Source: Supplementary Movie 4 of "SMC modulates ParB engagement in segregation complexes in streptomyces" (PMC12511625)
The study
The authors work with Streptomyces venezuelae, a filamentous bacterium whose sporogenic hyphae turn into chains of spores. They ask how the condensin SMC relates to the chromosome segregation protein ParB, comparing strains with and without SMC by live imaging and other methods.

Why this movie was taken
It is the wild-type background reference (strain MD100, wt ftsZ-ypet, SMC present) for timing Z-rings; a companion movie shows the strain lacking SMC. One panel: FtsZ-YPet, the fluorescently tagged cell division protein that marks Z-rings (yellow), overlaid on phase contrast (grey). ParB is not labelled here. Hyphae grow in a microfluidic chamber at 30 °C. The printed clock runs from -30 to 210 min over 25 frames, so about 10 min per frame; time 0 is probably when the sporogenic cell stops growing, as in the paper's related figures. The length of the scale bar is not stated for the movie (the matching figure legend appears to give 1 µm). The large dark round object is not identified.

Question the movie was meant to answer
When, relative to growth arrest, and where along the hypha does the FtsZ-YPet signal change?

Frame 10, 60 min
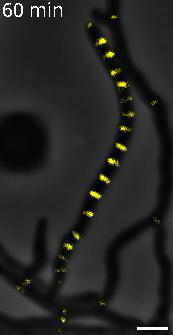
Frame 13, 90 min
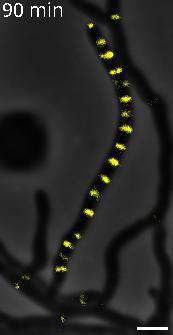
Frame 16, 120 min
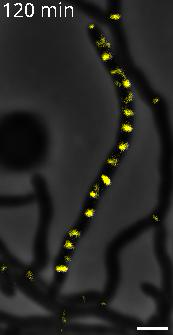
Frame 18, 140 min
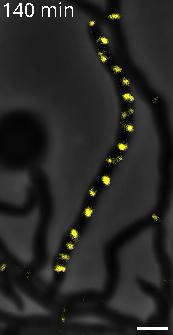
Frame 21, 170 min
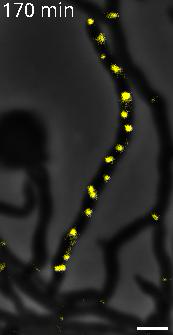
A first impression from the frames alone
Two neighbouring rings trade brightness back and forth before one is lost. Frames: at 50-60 min ring 5 is bright and ring 6 faint; at 80-90 min ring 6 is bright and ring 5 fades to edge spots; at 110-130 min ring 5 is bright and ring 6 patchy or faint; from 140 min ring 6 brightens as ring 5 shrinks and vanishes by 170 min. Repeated opposite changes fit exchange between neighbours better than independent flicker. Inference: a local FtsZ pool, or filaments passed between sites, would couple them, with a winner-takes-all end. Focus changes should tend to affect such close sites in the same direction, though this is not certain for a tilted or curved hypha.

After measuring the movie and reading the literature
Neighbouring division rings trade FtsZ brightness
In 2 of 3 filmed Streptomyces hyphae about to break into spores, when one FtsZ division ring dims the ring next to it tends to brighten, but repeated swapping of the lead between two anticorrelated neighbours was clear in only one pair, and the cause is untested.

The tests that would settle this, raw z-summed images and photoconversion of one ring, are not available, so the cause is untested. What can be tested is whether neighbouring rings change oppositely, and in 2 of 3 hyphae they do.

Streptomyces sporulation builds a ladder of FtsZ rings inside one long cell, so many division sites share a cytoplasm. The first reader saw two neighbours alternate. They do: one leads at 50-70 min, the other at 80-90, the first at 110-130, the second from 140 as the first fades, while their sum barely changes (CV 0.14 against 0.51 and 0.57). But this is a rare event: 1 of 16 adjacent pairs here, 0 of 13 in the strain lacking SMC, combine three lead changes with strong anticorrelation.

The weaker, general claim is better supported. Across 17 sites, adjacent rings correlate at about -0.25 and distant ones at about zero (p about 0.0002). Narrow windows, removing the named pair and counting area keep it. Without SMC, adjacent r is about -0.48 at 50-110 min, 11 of 13 pairs negative. Synthetic independent rings give zero and pure exchange -0.51, so coupling is partial in the main movie.

Several results oppose a simple reading. In the main movie the effect is confined to closely spaced pairs; the wider half gives -0.03. A processing halo would do that, although Movie 5 shows the effect equally in wide pairs (-0.49). Movie 1 does not repeat it, with dim, moving rings and 15 min frames. Gap signal does not follow transfer. The summed signal is unusually steady at 70-140 min but not over 50-170 min, and split halves are weak.

Local competition for FtsZ remains the best single explanation, at about even odds; processing is the main rival. Focus change predicts the wrong sign.

The paper uses these movies only for ladder timing; Fig. 1 and Supplementary Figs 2 and 5 show stills and timing without ring traces. Earlier work on the same strains reports uneven ring brightness along hyphae, and Bacillus FtsZ can migrate from a ring to the next site in a mutant. What may be new is that unevenness trades between neighbours. Three hyphae of display-scaled frames make this a lead worth testing, not a settled result.

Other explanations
1. Independent flicker or noise: predicts r near 0 (synthetic range -0.20 to 0.26); observed -0.24/-0.26 with p 0.0002 and -0.48 in Movie 5. Fits Movie 1. About 10%. For the single swapping pair taken alone chance is harder to exclude: 1 of 16 pairs.
2. Processing or optical halo (deconvolution, local background subtraction, LUT floor): predicts stronger effect in close pairs, which the main movie shows (-0.4 against -0.03). Against: Movie 5 shows none of that dependence (-0.47 against -0.49), and the named pair compensates almost fully. Not excluded without raw data. About 20%.
3. Window bleed: same spacing prediction; narrow windows keep the effect. About 5%.
4. Focus, drift or tilt: predicts neighbours moving together (inference). About 3%.
5. One well-mixed pool with global competition: predicts equal weak negative r at all distances; distant pairs are near 0 in the main movie. About 7%.
6. Rings constricting and disassembling out of step: explains late opposite trends, not the earlier reversals. About 5%, more after 140 min.

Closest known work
Nearest data: PMC8410768 (passages opened), same strains MD100 and TM004: kymographs and spread of Z-ring brightness along hyphae, more varied without SMC, read as lower ring stability. Same: uneven rings. Left as new: that the unevenness is anticorrelated between neighbours in time.
Nearest mechanism: PMC7858058 (passages opened): Bacillus FtsZ splits from a ring and migrates to the next site in a noc mutant. Left as new: apparent two-way trading between fixed sites, in Streptomyces.
PMC7968930 (opened): WT FtsZ-YPet kymographs and ring-averaged traces; averaging hides ring-by-ring trading.
PMC8748795 (passages opened): single-ring traces and migrating rings in a sepX dynB mutant; no trading in passages read.
Published kymographs and videos were not re-measured; closed papers, including the 2017 DynA/DynB paper, were not read. Ten searches found no report of trading.

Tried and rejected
Went against the reading: wide-spaced pairs show no effect in the main movie; Movie 1 no repeat; gap signal does not track transfer; steady total fails at 50-170 min and is only p 0.07 in Movie 5; split halves p 0.025 and 0.14; Movie 5 effect diluted over 30-120 min; named pair only rank 20 in stepwise changes; repeated swapping in only 1 of 16 and 0 of 13 adjacent pairs; no consistent two-ring alternation.
Rejected as sole causes: window bleed, dependence on the picked pair, saturation.

